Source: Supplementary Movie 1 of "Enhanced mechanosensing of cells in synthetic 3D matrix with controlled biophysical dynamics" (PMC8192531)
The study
The authors encapsulate human bone marrow-derived mesenchymal stem cells (hMSCs) in 3D hyaluronic acid hydrogels held together by reversible host-guest bonds. They test how the bonds' binding kinetics, and the way the cell-adhesive RGD peptide is attached, affect the cells.

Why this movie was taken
It follows live cells in one gel, HA-ADA-cRGD, during the first day after encapsulation. Its crosslinks are cyclodextrin-adamantane pairs, which bind and unbind quickly (short bond lifetime), and RGD is covalently attached to the polymer. Cells were seeded at 10 million per mL. Single panel; cells appear green on black. The green label is not stated for this movie (the paper uses calcein AM, a live-cell dye, in a separate viability assay). Confocal time-lapse, 10x objective, in a live-cell incubation chamber; the methods give one image every 30 min for 24 h. The printed label reads 0-24 h; there is no running clock and no scale bar is given.

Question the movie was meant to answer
What do the encapsulated cells do in this gel over the first 24 h, individually and relative to their neighbours?

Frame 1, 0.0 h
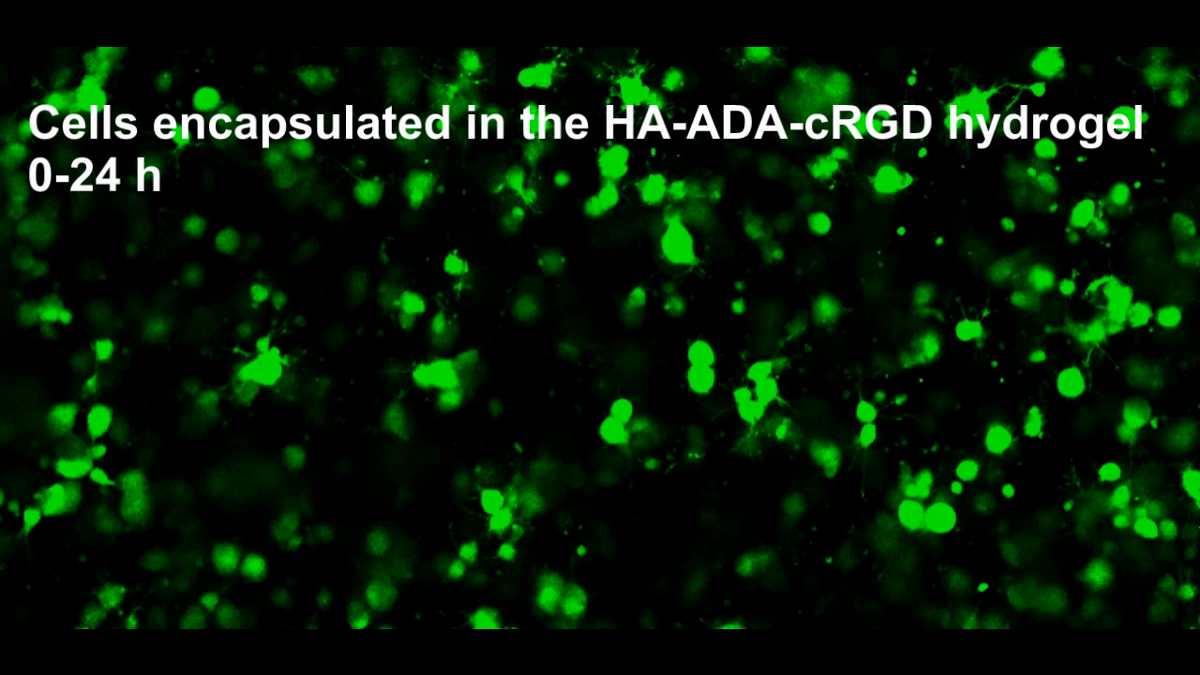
Human mesenchymal stem cells sit inside a hyaluronic acid network held together by cyclodextrin-adamantane pairs that continually unbind and rebind. In other gels, such cells bind RGD through integrins, link it to actin and pull with myosin; actin-driven protrusions push outward and sample the surroundings. A covalently crosslinked, non-degradable mesh usually confines a cell to a rounded shape. Here the short-lived bonds should let the network rearrange around a protrusion, while covalent RGD stays on the polymer as a grip. A bond that yields quickly may also give little sustained resistance to pulling, so the movie tests whether cells spread, move or gather with neighbours.

Most cells are still rounded, as expected soon after suspension in a gel, and lie at several depths, the hazy ones out of focus. Yet some have already begun probing: the compact group in the close-up sends out thin, branched processes, and nearby cells taper into points, one toward its neighbour. Extension therefore probably began between encapsulation and the first image. Pairs and small clumps sit among single cells, but one frame cannot tell whether they met by moving, were seeded together at this high density, or merely overlap in depth. The retained label suggests largely intact cells, though the dye is unstated.

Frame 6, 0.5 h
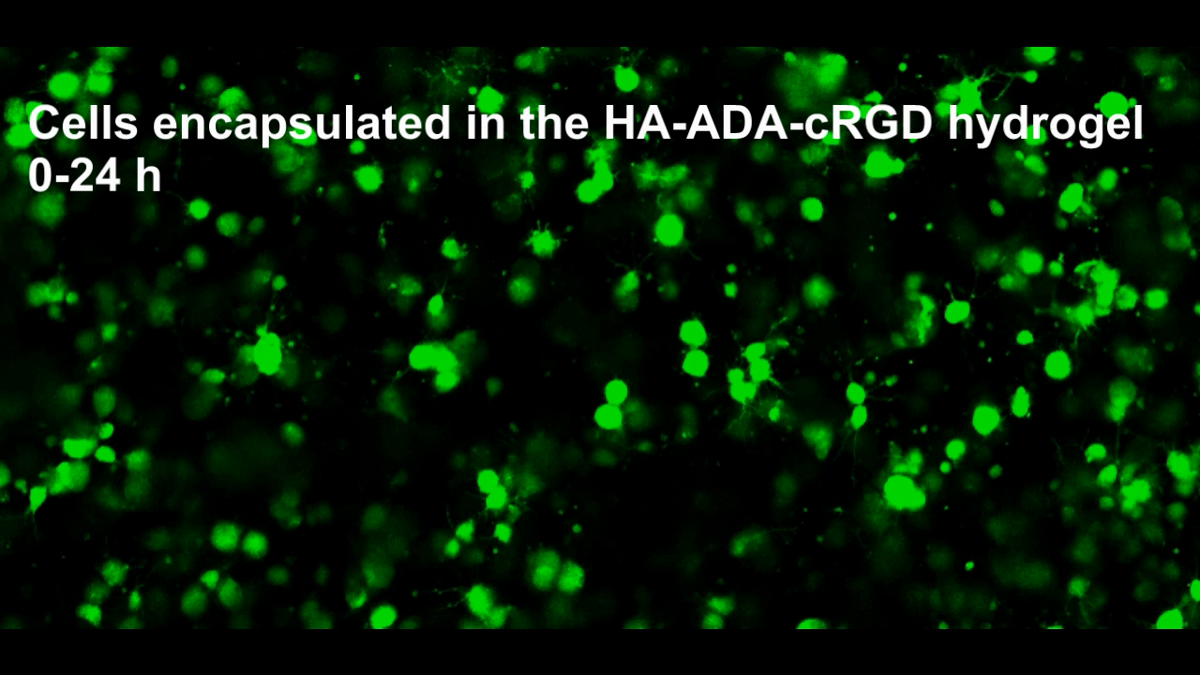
Within half an hour the stem cells are already remodelling themselves and their contacts, with early protrusions turning over rather than simply lengthening. In the close-up, a cell that held out several knobbed processes keeps one clear process while its body rounds. Elsewhere, a pear-shaped cell becomes spherical, and a branched clump draws into a more compact body with fewer visible arms. This fits actin protrusions that grip covalent RGD, then retract because the fast-exchanging network yields under the pull; slipping into another focal plane could mimic some losses.

Contacts change in both directions. Two touching round cells now form one compact, lobed mass, through tighter adhesion or one sliding over the other in depth, with no evidence of fusion. Another touching pair has opened a small gap. Most neighbours, by contrast, shift together and keep their arrangement, so that displacement probably reflects gel settling, contraction or drift rather than migration. Net aggregation is not established yet.

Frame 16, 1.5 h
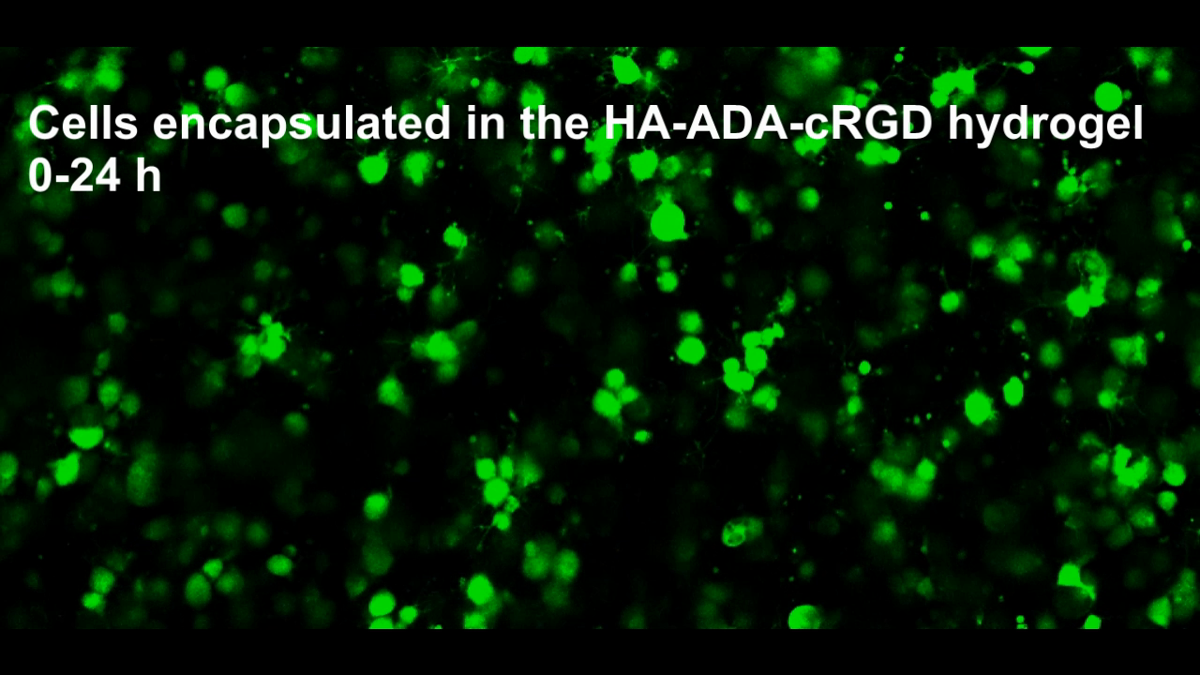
The stem cells keep reshaping their own edges, while most apparent joining of neighbours is cells rising into focus. Near the centre, a touching pair seems to become a three-lobed cluster, but the third cell was already there as a haze; it sharpens in place and comes no closer to the pair. The branched clump beside it likewise lengthens into a chain because bodies along its upper end sharpen where they lay. In the group below, more bodies become distinct at close quarters. Depth change therefore explains much of this, and new cadherin contact or myosin pulling between neighbours is not shown. At this seeding density many cells probably already lie within reach of each other.

Protrusions do not all turn over quickly. In the close-up, one cell keeps its single process throughout, so grip on covalent RGD can last about an hour, whereas a nearby broad, ragged group rounds into a compact body with a curved lobe. Near the lower edge, a cell with a long process later broadens. Two neighbouring round cells in the close-up keep their gap, so the cells have not yet begun to gather.

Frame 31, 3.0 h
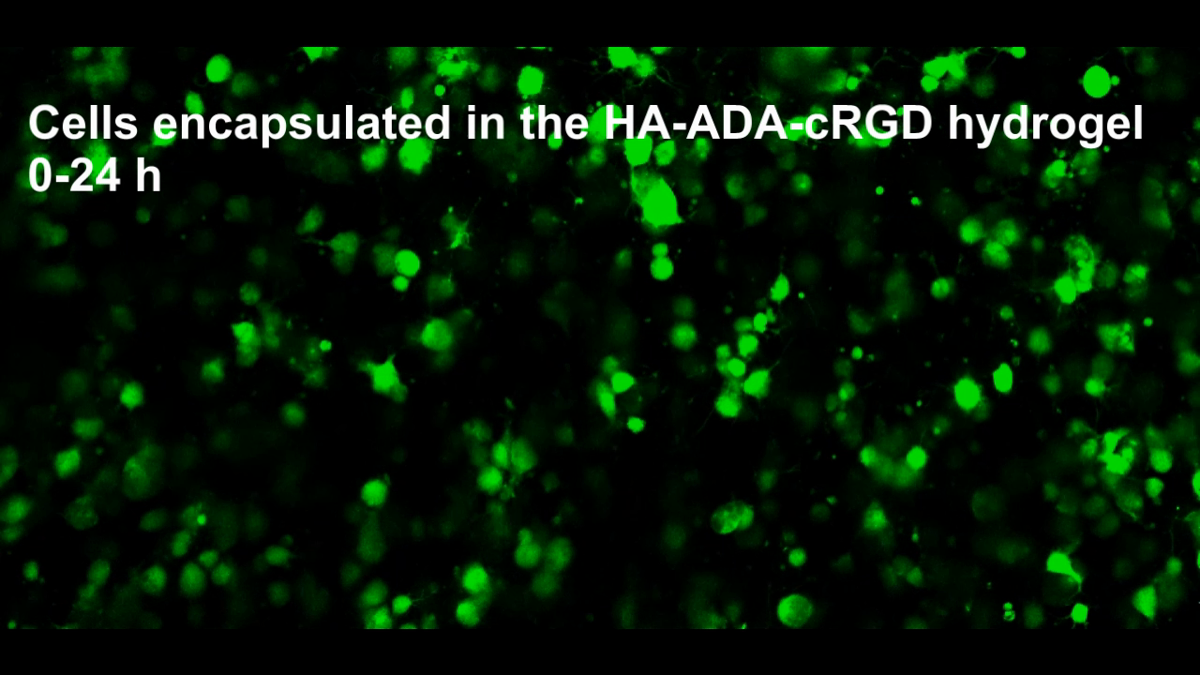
Individual stem cells now change shape more clearly than the population gathers. Left of centre, a compact cell grows several short points and becomes star-shaped by about 2.5 h; the large round cell below the title turns angular and tapered over the same period, and a smaller rounded cell to its left gives way to a branched form. Probably actin protrusions are gripping covalent RGD while myosin tension pulls the body into corners, which the fast-exchanging network can accommodate.

Group membership cannot yet be read as adhesion. In the three-lobed cluster, the uppermost cell dims in place as the third cell brightens in place, and the lower one narrows into an elongated body; cells passing through the focal plane explain this better than parting. The chain nearby resolves into more separate rounded bodies, and the branched clump to the left dims and breaks up visually, probably by leaving focus.

In the close-up, most cells keep their arrangement while shifting together, and the single-process cell still holds its extension. Lasting grip and local confinement therefore coexist with spreading, without net aggregation yet.

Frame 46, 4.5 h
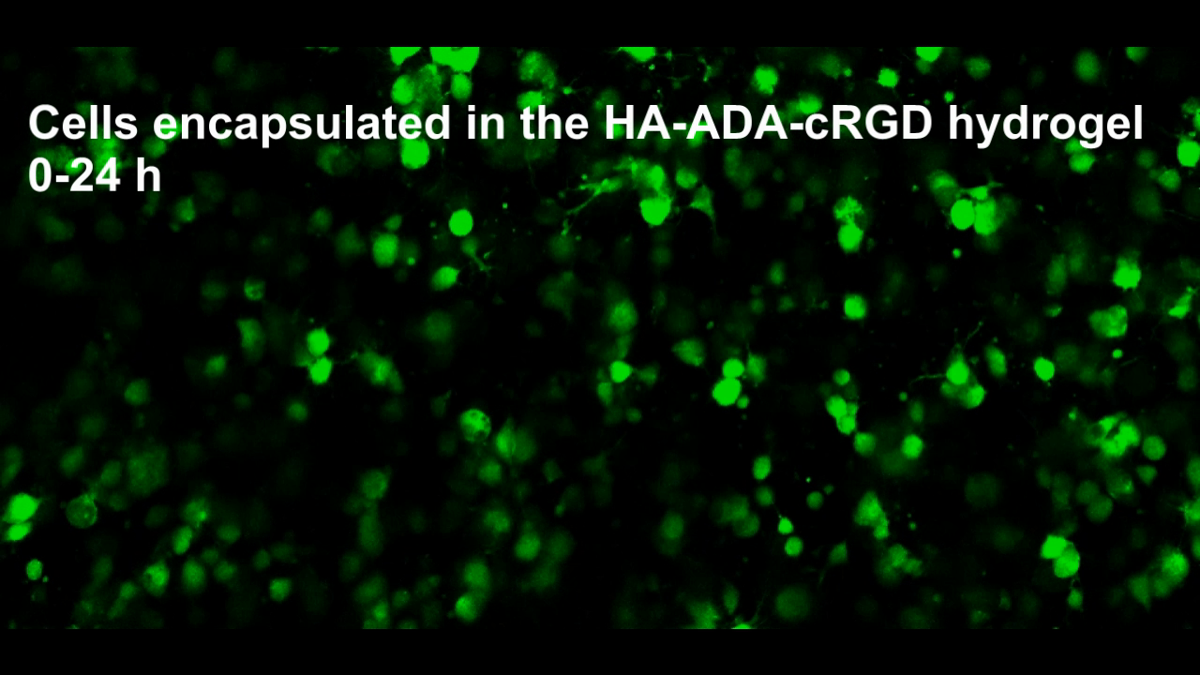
The stem cells now extend longer processes while some neighbours pack more tightly, so spreading and local gathering run in parallel. In the close-up, a round cell of the lower pair grows a thin, beaded process by about 4 h; at 4.5 h its body is tapered and a second process points another way, yet its neighbour stays separate. Actin protrusions gripping covalent RGD probably thread through the mesh as its short-lived bonds reopen.

In the cluster above, one cell brightens and presses against its neighbours, a branched extension appears beside them by 4 h, and the bodies then look closely packed. The lower part of the central chain likewise draws into touching round bodies, reversing its earlier loosening; cadherin adhesion and myosin tension are likely but untested.

Many cells across the field sharpen or fade together in the last half hour, suggesting a focal shift or gel settling. The star-shaped cell's fading and the new bright pair beside it are therefore not proof of rounding or migration.

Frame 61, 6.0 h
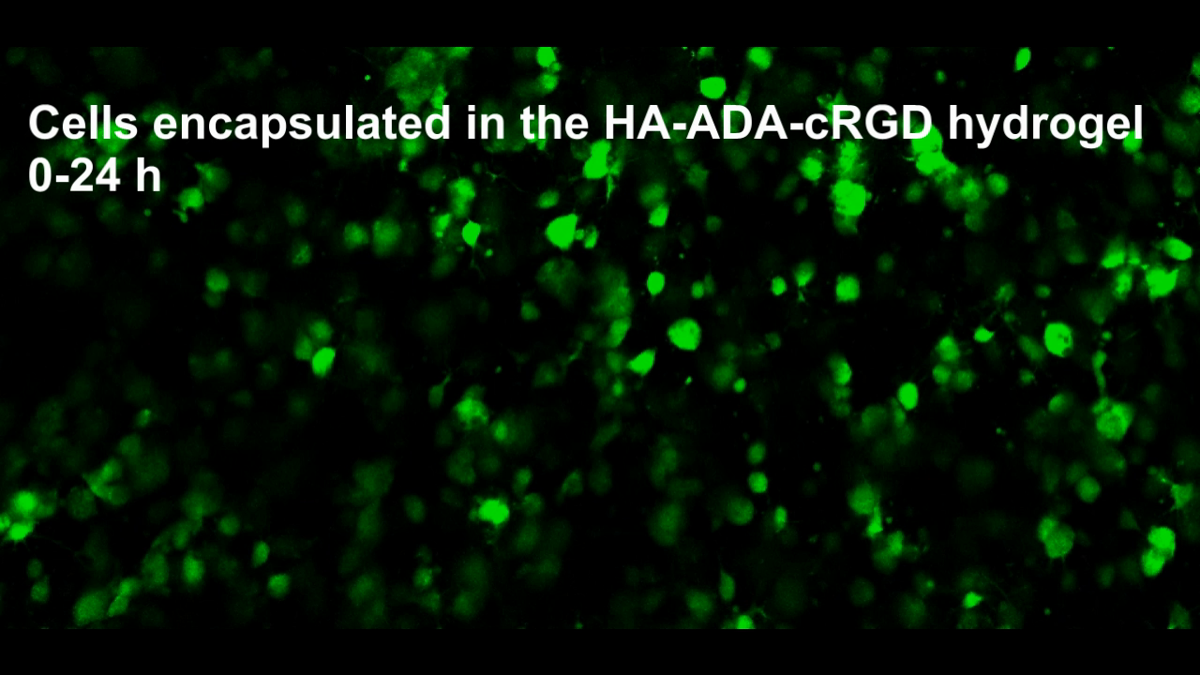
The stem cells now combine local compaction with reaching, while many thin processes remain changeable. Near the right edge, a ragged group with gaps between its bodies draws into a compact, rounded mass by about 5 h. A thicker, beaded stalk then becomes clear, running from this mass to small bodies above it by 5.5 h, and persists at 6 h. Cell-cell adhesion and myosin tension could tighten the group while actin pushes the stalk through the fast-exchanging mesh; whether the stalk joins two cells is unresolved. To the left in the close-up, two stacked cells also merge in outline into one broad, rough-edged mass, without evidence of fusion.

The gathering is not uniform. The ring-like group beneath the title stretches into a chain, and the tapered cell's long processes become faint. Its body dims too, while a large round cell nearby, with dark vacuole-like spots, steadily sharpens. Movement through the focal plane therefore probably explains part of this turnover, so retraction and population-wide aggregation remain unproven.

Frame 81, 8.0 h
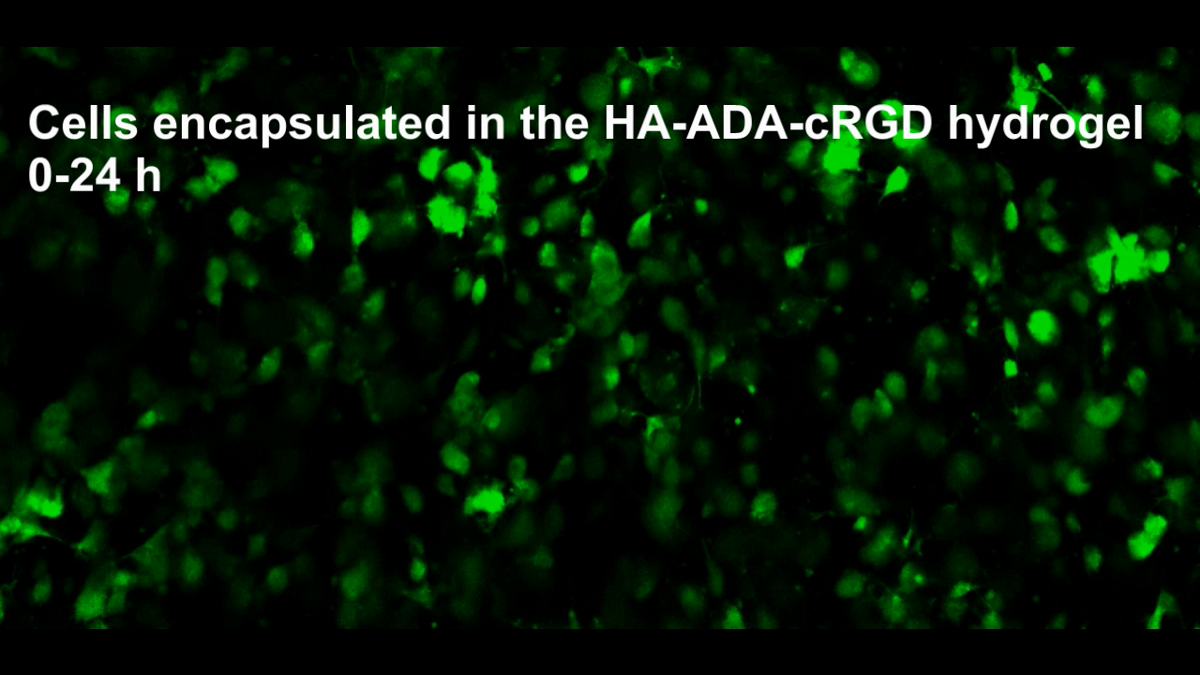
Local clustering becomes more convincing as more stem cells also take on tapered shapes. At the right edge, separate bodies around a gap brighten and close up by about 7 h, then pack into a jagged, wedge-lobed mass by 8 h. Left of centre below the title, scattered bodies likewise become a tight group beside a ragged, elongated cell. Cadherin adhesion and myosin tension could draw neighbours together as the fast-exchanging network yields, although cells entering focus add to the apparent crowding.

Polarisation is clearest below the title on the right, where a ragged cell becomes angular and then tapers into a tail. A second spindle-shaped cell sharpens below and to its right, and a fine process extends from the group at the left edge. These shapes suggest sustained grip on covalent RGD.

Spreading remains uneven: the large vacuole-spotted cell stays round beside two small, separate neighbours. The beaded stalk fades along with the mass below it, so focal change could explain its loss as well as retraction.

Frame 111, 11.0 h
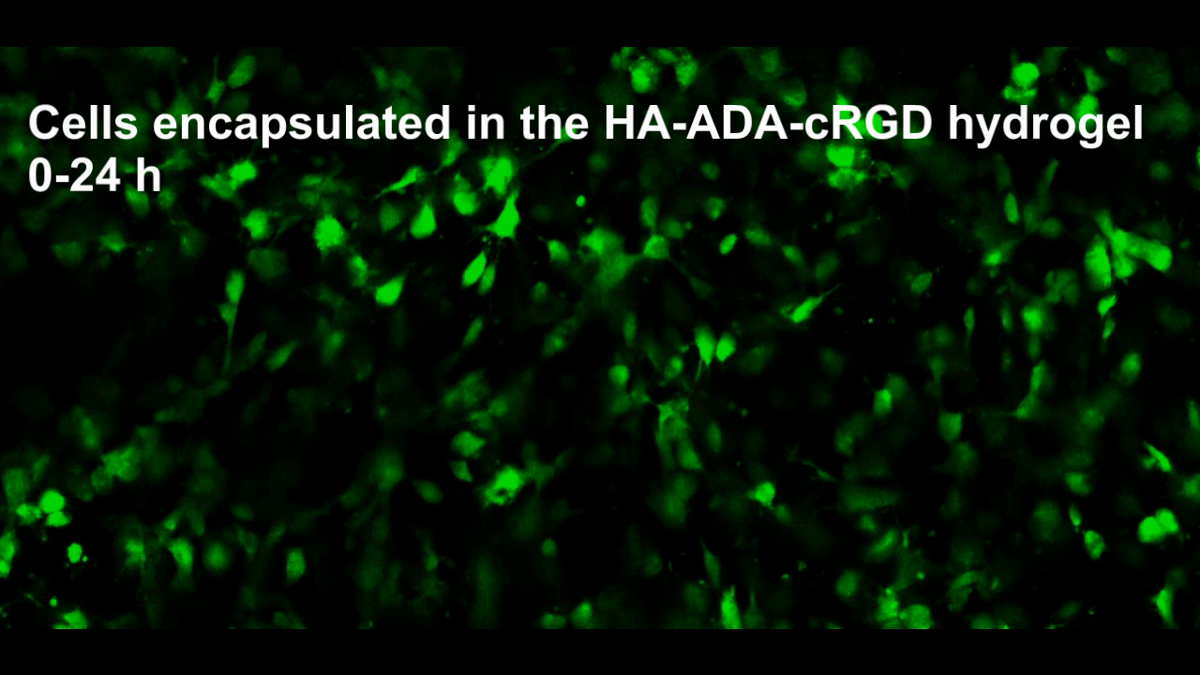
Polarised, spindle and star shapes are now spreading through the stem cells, with local contacts kept rather than gathered into one mass. In the close-up, a dim cell below the ragged group sharpens, sends out fine processes by about 9 h, then becomes a broad, pointed star that lasts to 11 h. A spindle lengthens nearby, and a cell at the left trails a long tail. Such persistence suggests integrin grip on covalent RGD is now stable enough for actin and myosin to maintain polarity, although the star also brightened as it came into focus.

The two oval cells beneath it stay paired while tapering, and three neighbours line up in a diagonal chain. By contrast, the bright group above opens into separate bodies, and the compact right-edge mass fans out into elongated lobes.

At the lower left, the cells build the clearest multicellular bridge so far: from 8 to 10 h their tapered arms thicken and meet at a shared node, framing cell-poor gaps. At 10.5 h bright round cells replace the ragged group at its left end, and by 11 h the bridge is no longer visible. Nearby cells shift together by about one cell diameter between 9.5 and 11 h, so the bridge may have given way under tension, though it could also have left focus.

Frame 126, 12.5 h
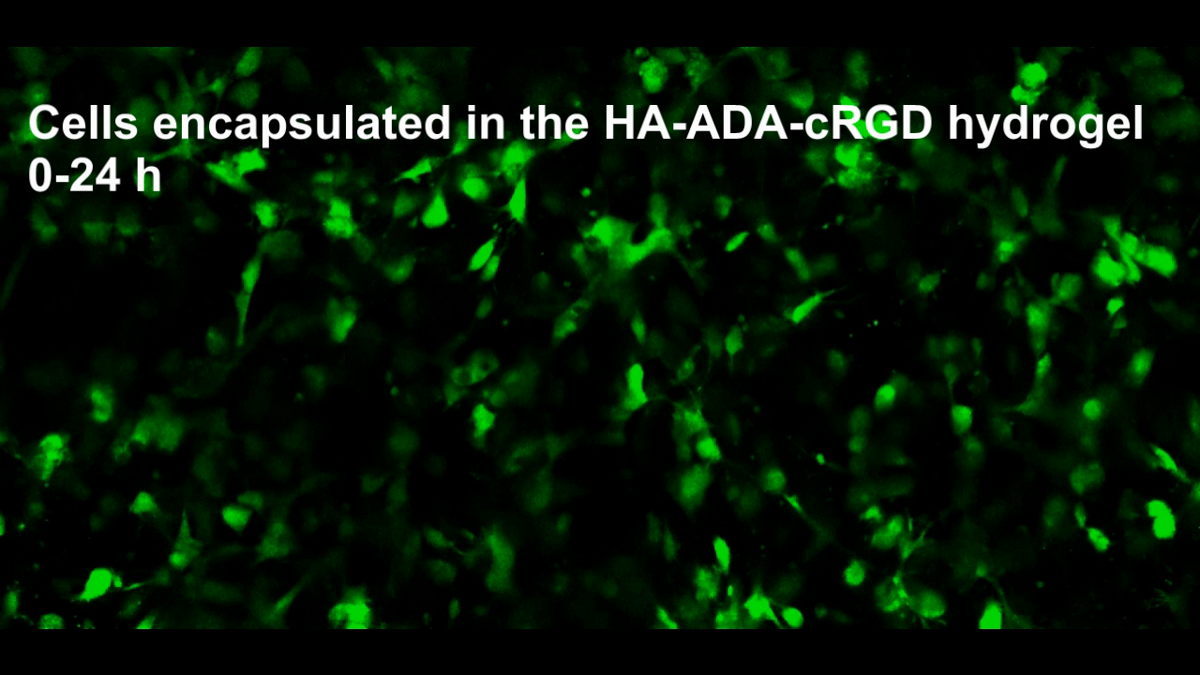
The stem cells hold a polarised state but keep renegotiating which protrusions they maintain. The star-shaped cell below the title narrows to a wedge, losing most of its points, and the long-tailed cell at the left draws its tail into a shorter, thicker taper. Probably myosin tension retracts weakly anchored arms while integrins hold RGD elsewhere. Just below the title near the centre, hazy bodies sharpen into a branched group with a curved bridge by 12 h, suggesting cell-cell contact, though focus contributes.

In the close-up, a ragged cell becomes a compact triangle, a round neighbour turns angular, and a spiky cell appears beside them. A stalk linking two bodies at 11.5 h is gone by 12 h, and the upper body then compacts. The cells here are carried about two cell diameters toward the field's centre between 11 and 12.5 h, roughly ten times farther than those at the right edge, leaving a cell-poor area with fine remnants behind them. Neighbours move together, so the gel itself is deforming locally. Cell traction is one possible driver, but settling or shrinkage of the gel would look the same. The bright round cells seen at 11 h vanish in one step, favouring depth change over respreading. Right-edge lobes remain clustered.

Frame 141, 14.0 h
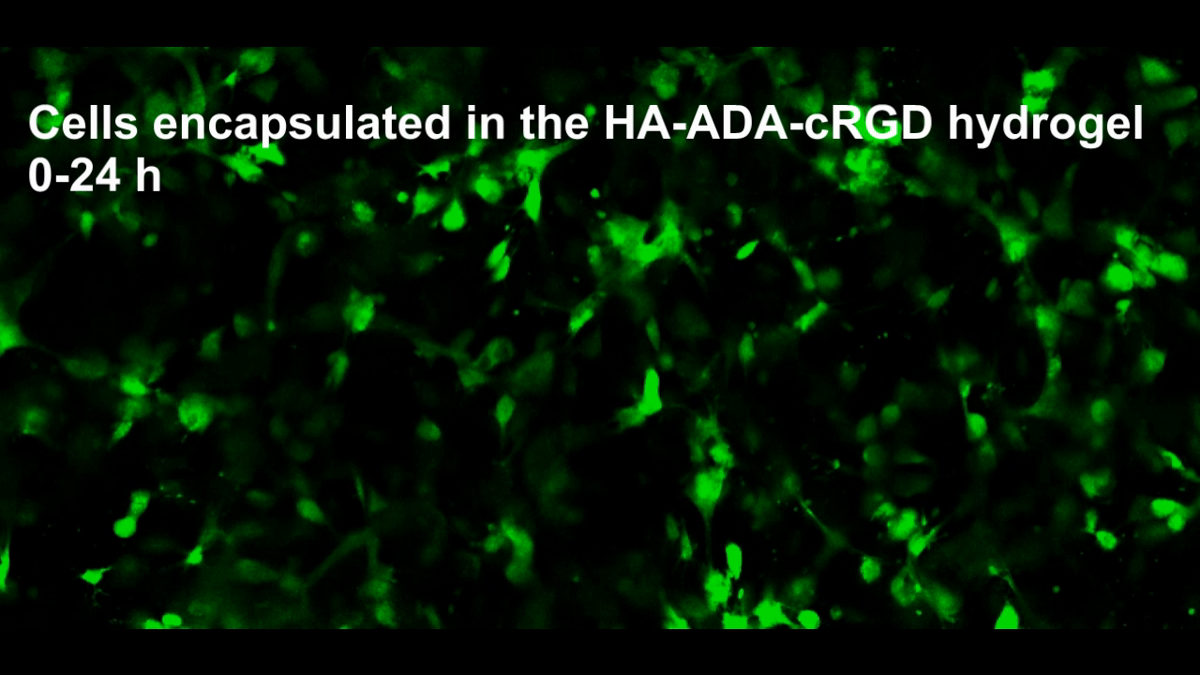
The stem cells keep extending and rounding side by side, while small groups become more clearly connected. The bridged group near the centre stays together and grows denser, with a tapered cell reaching away at its lower left. Farther left, a long strand comes into view, running from a small cluster to a rounded cell. Below the bridged group, a compact cell flares into a pointed foot, and the bodies beneath line up in a tapered chain. Such persistence fits integrin grip on covalent RGD plus cell-cell adhesion, in a network yielding enough for local rearrangement.

Rounding is clearest in the close-up, where a broad, ragged cell becomes a rough ball by 13.5 h, partly by sharpening. Beside it, bodies gather into a short chain, and a beaded thread points toward the ball by 14 h. A two-lobed doublet appears at 13.5 h; contact, overlap or division are possible. A tapered cell nearby gives way to beaded remnants, perhaps retracted processes, fragmentation or loss of focus. Close-up cells are again carried together, about one and a half cell diameters against half a diameter at the right edge, so the gel keeps deforming unevenly. Its driver is not visible, and individual migration remains unproven.

